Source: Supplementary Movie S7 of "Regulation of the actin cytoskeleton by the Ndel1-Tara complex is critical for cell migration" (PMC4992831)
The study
The authors use cultured human SH-SY5Y neuroblastoma cells to ask what two proteins, Ndel1 (known mainly for microtubule-related functions) and Tara (an F-actin-binding protein, also called TRIOBP-1), do in actin organization and cell movement. They overexpress each protein or deplete it with shRNA.

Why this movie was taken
It is the Ndel1-knockdown condition in a set of live recordings that also includes control, overexpression, Tara-knockdown and rescue cells. The cells express RFP-UtrCH, the actin-binding domain of utrophin fused to RFP, which labels F-actin; it is shown here in greyscale, in a single panel. Spinning disc confocal, one frame every 10 s for 20 min (121 frames). No clock or scale bar is visible in the first and last frames. In the paper, filopodia are thin (under 1 µm wide) UtrCH-positive protrusions extending at least 0.75 µm from the leading edge; each was followed from appearance to disappearance to measure its lifetime.

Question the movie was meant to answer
How do peripheral F-actin and filopodia behave over time in a cell depleted of Ndel1?

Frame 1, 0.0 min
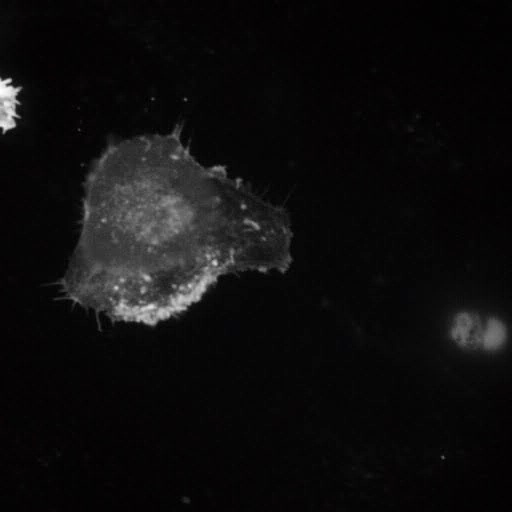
This SH-SY5Y neuroblastoma cell, depleted of Ndel1, keeps its F-actin in several structures at once, all reported by RFP-UtrCH. In motile cells generally, Arp2/3 builds branched networks that push a lamellipodium forward, while formins, Ena/VASP and fascin build the parallel bundles of filopodia; cofilin disassembles older filaments, and myosin II pulls on the cortex. How long a filopodium lasts depends on the balance between tip growth, bundling and rearward flow. Ndel1 is best known as a partner of Lis1 and dynein on microtubules, so the experiment asks whether its loss also alters peripheral actin, perhaps through Tara, which binds F-actin and protects it from depolymerization (PMC7663296).

At the start the cell is spread and unevenly polarized. One convex edge carries a broad, dense, ragged F-actin band, probably an active lamellipodium or ruffle, with bright puncta behind it that could be endocytic actin patches, macropinosomes or adhesion-like actin foci. The opposite, smoother side has mostly a thin cortical line, with one small ruffle beside the narrower, actin-poor lobe that extends to one side. Filopodia are few and clustered at the corners, with short spikes between. The central signal is granular, so it probably mixes unbound probe and out-of-focus cortex near the nucleus with fine internal puncta. A single frame cannot show turnover or filopodial lifetime.

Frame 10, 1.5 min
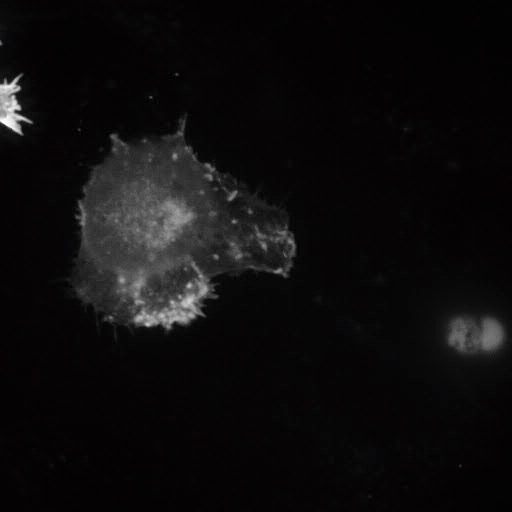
The cell is redistributing its F-actin within a minute and a half while its body barely moves, so polymerization and disassembly are running fast at the edge. The dense band breaks up at its left end and concentrates to the right, where short spikes emerge from about 1 min. Actin-rich ridges now run inward from both ends of this band around a dimmer patch, which could be a dorsal ruffle folding back, probably Arp2/3-driven, or simply a thinner region between denser networks.

The side lobe, actin-poor at the start, gains a bright rim at its tip by 0.7 min and then short filaments and foci behind it, suggesting that assembly has been switched on there too. On the upper edge beside it, short spikes and a folded bundle appear at 1.0–1.3 min.

Filopodia behave unequally. Those pointing out from the lower-left corner dim and shorten. On the margin next to it, one filopodium lasts the whole interval and another grows out from about 0.2 min as the band withdraws, is longest near 1.2 min and still projects at 1.5 min. The upper protrusion persists, its two prongs drawing together as F-actin brightens at their base near 1.0–1.2 min, and a stubby new one holds at the upper-left corner. Such persistence may reflect stable bundling or tip adhesion, but without control cells it cannot be attributed to Ndel1 loss.

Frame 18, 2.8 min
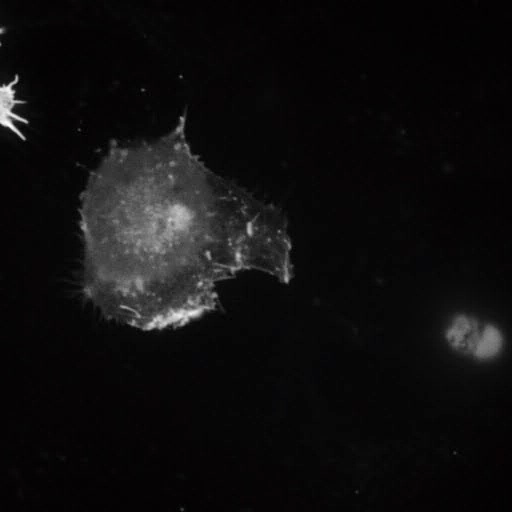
The cell is shifting part of its peripheral actin from dense, irregular network into linear bundles. The ridge that enclosed the dim patch breaks up by about 2 min, briefly leaving spiky clusters near the notch beside the side lobe. This fits a transient ruffle better than a fixed thin zone, though neither is proven. Spikes there lengthen around 2.2–2.3 min and have mostly shortened or gone by 2.8 min, while the dense band compacts along a smoother edge. Distinct bundles then appear at its left end and across the notch, perhaps from spikes folding back or from myosin- and crosslinker-driven alignment.

In the side lobe, rim actin flares near 2.3 min and then thins, while foci once near its upper margin lie farther inward, as rearward flow would produce. Its edges now arc between pointed corners, suggesting tension between adhesions.

The upper protrusion still persists with a thicker base, probably anchored; the upper-left stub has shrunk, and fine filopodia fringe the lower-left side. Lifetimes clearly differ within this one cell.

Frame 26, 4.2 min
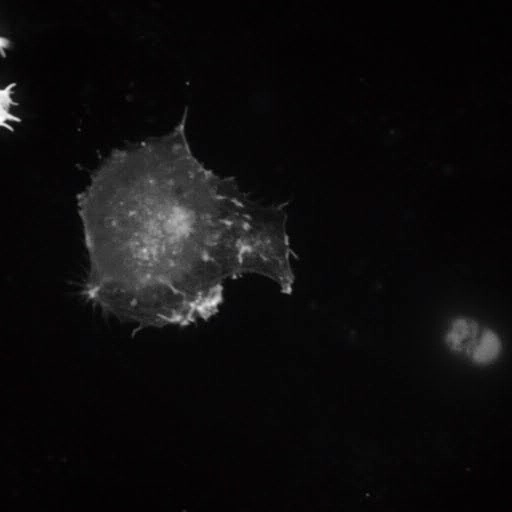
The cell keeps rebuilding its edge in short local bursts. The bundles seen at 2.8 min are mostly gone within about 40 s, so the shift toward linear bundles I described was transient. The dense band withdraws from its left end and gathers into a thick, ragged clump beside the notch, probably a ruffle folding or contracting. A new straight bundle runs inward from it at 3.3 min, lengthens, then bends by 3.7–4.0 min, as a filament bundle would if compressed or carried by rearward flow.

The side lobe sprouts spikes around its tip at 3.3–3.5 min, but by 4.2 min most have gone, leaving a thin concave edge with a few filopodia near its corners. F-actin foci inside it enlarge and cluster, perhaps by merging or by local assembly.

At the lower-left corner, filopodia now radiate from one bright focus, suggesting a shared root or adhesion. The upper protrusion still outlasts these brief spikes, though its base has slimmed.

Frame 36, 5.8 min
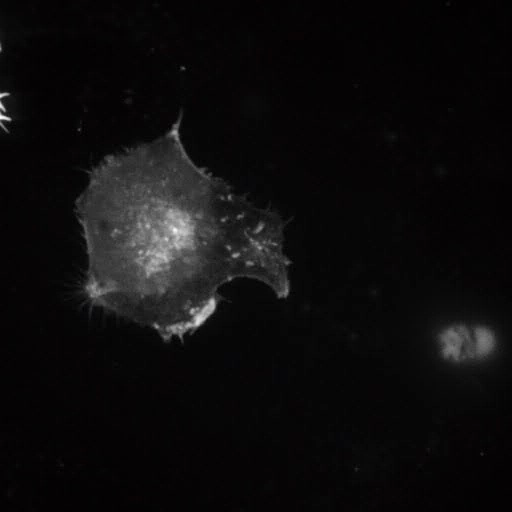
The cell is cycling its main ruffle: F-actin gathers, folds, then spreads along the edge again. The inward bundle is gone by about 4.5 min, and filaments briefly line the notch before merging into a looped, rounded clump at 5.0–5.5 min, as a membrane ruffle curling upward might do. By 5.8 min the clump has become a broad band with short spikes on its outer side. This probably reflects renewed Arp2/3-driven assembly or the ruffle settling back down, so dense actin keeps returning to the same stretch of cortex.

In the side lobe, the cluster of foci peaks near 4.5–4.7 min, then breaks into separate short rods. That makes stable adhesions less likely and suits short-lived actin assemblies, whether endocytic or remnants of ruffles.

The lower-left focus keeps its fan of fine filopodia, and the upper protrusion persists with a brighter base. These corners are probably anchored, with the concave edge between corners holding tension.

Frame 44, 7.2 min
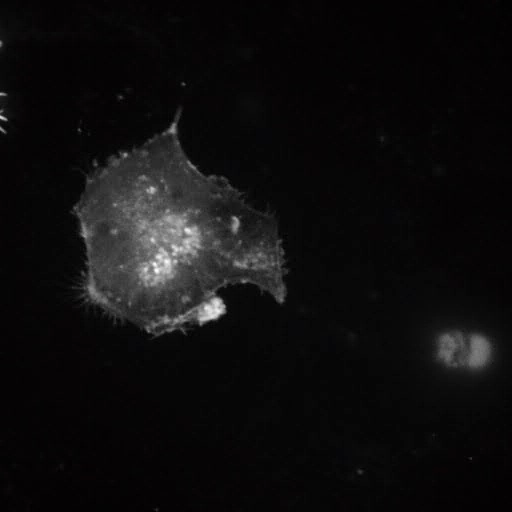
The cell splits its main ruffle into two actin structures with different fates. The broad band brightens along the edge until about 6.3 min, then divides. The part beside the notch rounds into a compact clump that persists to 7.2 min, while the left part thins to strands along the margin with a few short spikes. Probably the clump is a folded ruffle still fed by assembly, while disassembly outpaces growth in the left part.

In the side lobe, most of the short rods vanish by about 6.5 min, supporting rapid turnover. A curved streak forms near the lower margin and loosens into a meshwork, while small foci near the upper margin give way to a bright crescent by 7.0 min, perhaps a macropinocytic cup or small dorsal ruffle. By 7.2 min a thin, scalloped flap also rises on the upper edge between the lobe and the upper protrusion.

The lower-left focus fades but its filopodia remain, weakening my idea that they share that root. The upper protrusion still persists. The central puncta become brighter and coarser, perhaps as vesicles or actin foci collect near the nucleus, although a focus shift could contribute.

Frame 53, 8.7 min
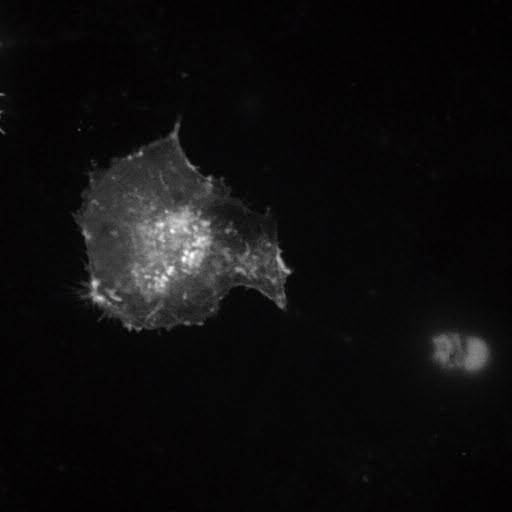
The cell dismantles its main ruffle and builds actin elsewhere. The compact clump beside the notch frays by 7.7 min, shrinks from 8.0 min and is gone by 8.7 min, so any assembly that had sustained it no longer keeps pace with disassembly. It leaves a thin, rounded edge with little net advance. Straight bundles run inward from this margin at 8.0–8.7 min, perhaps ruffle filaments gathered by crosslinkers or filopodial roots drawn into the cell.

Meanwhile the side lobe assembles a bright rim at its tip by 7.7–8.0 min, which breaks up into curled strands and foci by 8.3 min before a pointed spur forms. The crescent near its upper margin narrows to a streak and then disperses, which suits a small ruffle or closing cup. The flap on the upper edge beside the lobe sprouts short spikes, brightens at its base at 8.2–8.5 min and is dimming by 8.7 min, a smaller and briefer ruffle than the one being lost.

The lower-left focus rebrightens and gains short rods behind it while its filopodia persist, so local actin can fluctuate without the fan being lost. The upper protrusion endures too, still far outlasting the ruffles.

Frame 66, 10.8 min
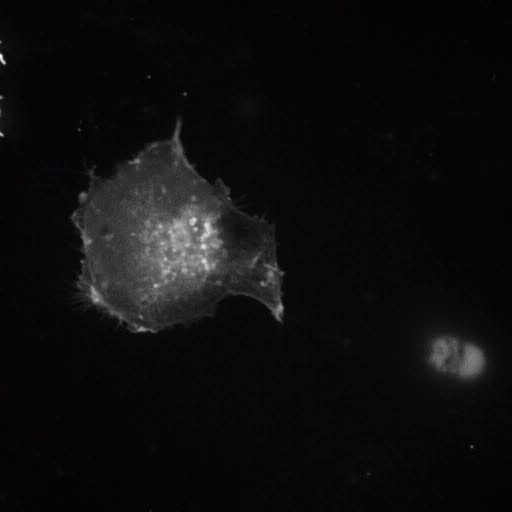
The cell lets its old ruffle site go quiet and keeps actin assembly to smaller patches around the rest of its edge. The lower margin near the notch stays thin, so the main ruffle has not re-formed there in over two minutes, unlike in its earlier cycles. Nearer the lower-left corner, a curved bundle at 9.3 min gives way to a straight rod at 9.7 min, then a brief spur, and finally F-actin lies along the margin. Bundles are probably being reoriented and folded into the cortex.

The side lobe loses most of its inner meshwork by 9.7 min, while its lower corner brightens and extends by about a twentieth of the cell's length, perhaps around an adhesion. On the upper edge beside the lobe, where a flap faded around 8.7 min, short spikes at 10.2–10.5 min precede another small flap. This edge probably ruffles on and off, and its flap is still thin and faint, so no stretch of edge now carries a dense ruffle.

Filopodia regrow at the upper-left corner, and the lower-left fan and upper protrusion persist. The central puncta line up along the side facing the lobe near 9.5–10.3 min and then spread out again without clearly dimming.

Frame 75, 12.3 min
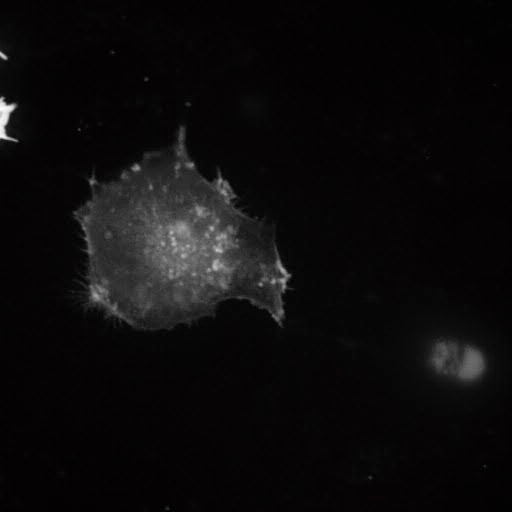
The cell keeps its old ruffle site quiet and steps up F-actin assembly at two other stretches of edge. On the upper edge beside the side lobe, the small flap condenses into a bright streak by 11.7 min, then opens into a ragged, spiky ruffle with a thin filopodium rising from it at 12.3 min. Branched filaments at the ruffle edge may have been bundled into this filopodium, as proposed in other motile cells. The side lobe's tip rebuilds its rim from about 11.8 min and bears short spikes by 12.3 min, again with little net advance.

At the lower-left corner, the focus breaks into rods and a looser cluster while its filopodia persist, but the F-actin farther along the lower margin has faded. Upper-left filopodia resolve into one main upright spike. The upper protrusion still endures, slightly shorter and with foci replacing its continuous basal band, so persistence does not mean a fixed actin core. Central puncta spread toward the lobe, probably as moving vesicles.

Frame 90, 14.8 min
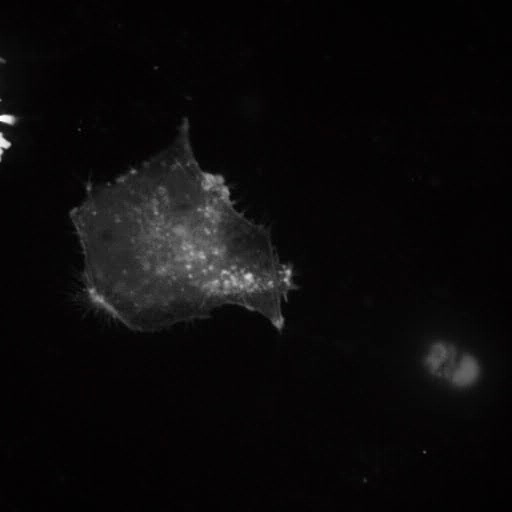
The cell accumulates internal puncta in the side lobe while its outline becomes more angular. From about 13.2 min puncta brighten at the lobe's base, and by 14.8 min they form a dense trail beside the notch, reaching toward the lobe tip. Signal at the lobe's base nearly doubles while the central cluster hardly changes, so the centre is not seen to empty into the lobe. Most foci brighten in place or creep slowly tipward. This fits local actin assembly on vesicles, or slow drift with the cortex or cytoplasm, at least as well as rapid motor-driven transport, although runs shorter than the 10 s frame interval would be missed. The puncta may be endosomes or lysosomes that hold the probe, or vesicles with actin coats; Ndel1's dynein role makes this interesting but proves nothing here.

At the lobe tip, the rim gives way to a small spiky outgrowth by 14.0 min. The upper-edge ruffle loses its filopodium and rounds into a clump, probably by folding. At the lower left, loose rods consolidate into one focus and a bundle along the margin, while the filopodial fan persists. The upper protrusion also persists, its base now widening into a taut-looking triangle, consistent with an anchored corner.

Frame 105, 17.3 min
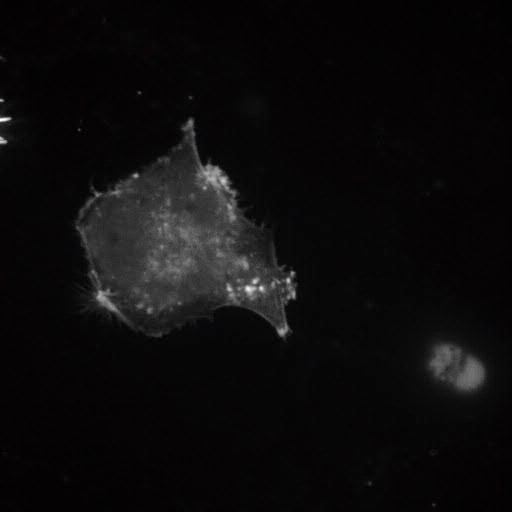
The cell keeps its bright internal puncta in the side lobe while it rebuilds cortical F-actin around much of its edge. At the lobe the dense trail spreads into a line reaching the tip by about 16.0 min, then thins to fewer, brighter foci by 17.0–17.3 min, while the central puncta become fainter and finer. This fits vesicles gathering and perhaps fusing there, although clearance or focus differences could also contribute.

The upper-edge ruffle spreads inward as a granular mesh until about 16.0 min, collapses to a spiky streak along the margin by 17.0 min, then thickens again by 17.3 min. Like the earlier main ruffle, it probably cycles through folding and renewed Arp2/3-driven assembly.

F-actin also thickens along the left and upper-left margins, where the upright spike curls over. The lower-left filopodial fan and upper protrusion persist, the latter with an actin-rich tip. The lobe's lower corner creeps outward a little while the lower-left corner stays in place, so this is local extension of the lobe rather than a shift of the whole field, and still not migration of the whole cell.

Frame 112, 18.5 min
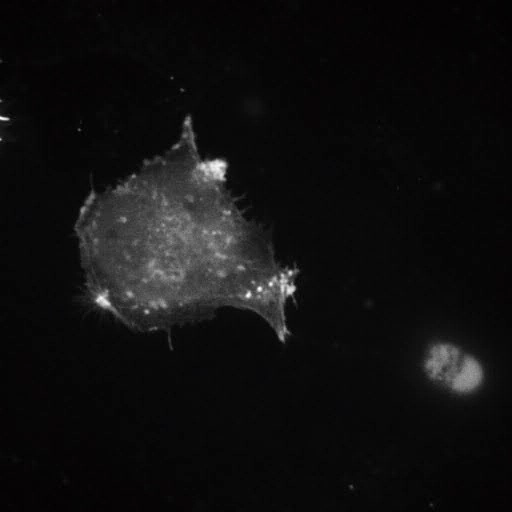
The cell pulls its upper-edge ruffle into one compact mass and makes new filopodia along margins that had been quiet. The ruffle's F-actin withdraws from the side nearer the lobe and condenses beside the upper protrusion by 18.0–18.5 min, leaving fine spikes on the vacated edge. Probably the membrane is folding up while Arp2/3 assembly continues at one end, and the spikes are bundles exposed or spared as the branched network disassembles.

At the lobe tip, a curved rim encloses a darker space at 17.5–17.7 min, as a ruffle closing into a cup would, but opens into spiky rods by 18.0 min, so closure is not shown. Behind it, the internal foci thin into a line toward the tip.

One filopodium at the notch grows from about 17.7 min and is gone by 18.5 min, while another lengthens from the lower margin. The upper-left spike straightens again, and the upper protrusion and lower-left fan persist, so brief and long-lived protrusions still coexist.

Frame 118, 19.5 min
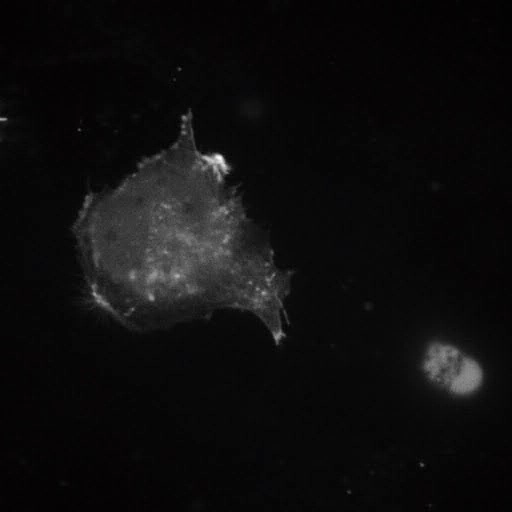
The cell is taking apart several dense F-actin structures while its corners stay in place. The filopodium that had lengthened from the lower margin collapses within about 20 s: it shortens to a stub with a bright swelling by 18.7 min, then to a dot on the cortex that fades by about 19.3 min. Its filaments were probably drawn back or buckled into the cortex faster than they were disassembled.

The upper-edge ruffle frays into loops and short spikes at 18.8–19.0 min, then shrinks to a smaller, streaky clump, as if disassembly now outpaces Arp2/3-driven growth. The lobe tip loses its spiky rods but sends out one long, straight filopodium that lies down along the lobe's outer side by 18.8 min, is longest near 19.0–19.3 min and is shortening at 19.5 min. The foci behind the tip lose their line and dim. Some of this late dimming could be a focus shift.

The lower-left focus stretches into a band along the margin while its fan, though fainter, remains. The upper protrusion also endures, with beaded F-actin near its tip, and the upper-left spike thins, so brief and long-lived protrusions still coexist.

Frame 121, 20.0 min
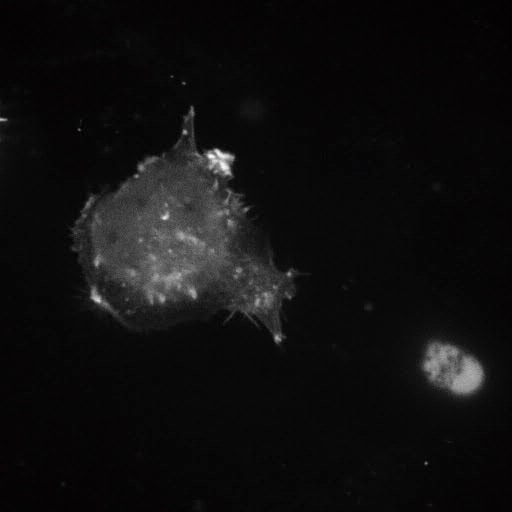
The cell ends the recording with a new burst of filopodia, so it can still initiate protrusions quickly despite Ndel1 depletion. Along the notch, a nearly smooth margin bears short spikes by 19.8 min and several straight filopodia by 20.0 min, probably from rapid tip elongation and bundling by formins or Ena/VASP with fascin. Another thin filopodium extends from the lobe tip, and spikes lengthen along the edge between lobe and ruffle. Others are lost: the filopodium along the lobe's outer side is gone by 19.7 min, and the upper-left spike, present since about 12.3 min, can barely be seen by 20.0 min.

The upper-edge ruffle compacts by 19.8 min, then widens into a bright, folded mass, so assembly has overtaken disassembly there again. Internally, F-actin forms fewer, brighter hooks and short rods; some may be dorsal folds rather than vesicles.

The upper protrusion and lower-left fan remain, probably anchored. Across 20 minutes, this cell combines durable corner protrusions with ruffles and filopodia that turn over in tens of seconds to minutes; whether Ndel1 loss shifts those lifetimes requires measurement against controls and rescue.

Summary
This Ndel1-depleted cell rebuilds its peripheral F-actin, reported by RFP-UtrCH, throughout the recording while staying spread. Its ruffles and bundles probably reflect Arp2/3-driven branching, filament crosslinking, disassembly and myosin pulling, none of which is labelled here.

From 0 to 8 min, a dense ruffle on the lower margin breaks up, gathers into clumps (4.2, 5.0–5.5 min), grows again to a second, smaller peak near 6.5 min and rounds up (7.2 min). It is gone by 8.7 min and does not re-form. The upper edge beside the side lobe bears only small, passing flaps and spikes until then. After about 3 min with no dense ruffle at either site, one builds there from about 11.7 min and cycles until the end. Internal puncta build up in the lobe from 13.2 to about 15.3 min, persist as fewer foci to 17.3 min, then fade.

The upper protrusion and a fan of filopodia at the lower-left corner are present throughout, the fan radiating from a distinct focus from about 4 min. Elsewhere, many spikes and filopodia come and go within tens of seconds to a few minutes. The lobe's lower corner advances steadily by about a third of the cell's length while the lower-left corner stays put, so the cell reshapes without clear migration.

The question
The movie answers the question partly. It shows that this depleted cell still makes peripheral F-actin and filopodia, and that their behaviour varies by place. Brief filopodia include one at the notch (about 17.7 to 18.3 min), one on the lower margin that collapses by 18.7 min, and one beside the lobe tip (18.8 to 19.5 min). Others last longer: a spike at the upper-left corner can be followed, with changing length and shape, from about 12.3 to 19.5 min, and some of the lower-left fan lasts for minutes. The upper protrusion, broader than a filopodium at its base, outlasts them all. New filopodia line the notch at 20.0 min.

The control recording also shows a dense ruffle that moves along the edge and filopodia of both short and long duration, and the rescue cell also ruffles and bears many filopodia. These behaviours therefore cannot by themselves be credited to Ndel1 loss. One cell per condition, with focus changes in the other recordings and no measured set of lifetimes, cannot show whether Ndel1 loss changes filopodial number, lifetime or stability.

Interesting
1. The ruffle changes site: the lower margin goes quiet by 8.7 min and the upper edge carries a dense ruffle only from about 11.7 min. The 3 min gap argues against a simple handover, in which edges compete for Rac activity or actin monomers and one gains as the other loses. The control cell's ruffle also relocates. I am confident of the sequence and have low confidence in competition. A Rac biosensor with local photoactivation would test it.

2. Bright puncta build up in the lobe at 13.2–15.3 min while the central cluster barely changes. Before that, the lobe-facing group of central puncta creeps about a tenth of the cell's length in 3 min, far slower than typical motor-driven runs, and later foci mostly brighten in place. They could be vesicles acquiring actin, slow drift with the cytoplasm, or a focus change. I have moderate confidence in the build-up and low confidence in microtubule transport. Endosome and microtubule markers, z-stacks, faster frames and nocodazole, compared with control and rescue, would separate these.

3. Some corners persist while the edges between them turn over. Adhesions may anchor them; in other cells, filopodia with myosin IIA at their base live longer (PMC6689027), so pulling at the base could help. The lobe's lower corner is different, because it keeps its bright actin tip while moving outward, so its adhesions, if any, must be renewed. Confidence in anchoring is moderate. Paxillin and myosin IIA imaging and laser cutting of the concave edges would test this.

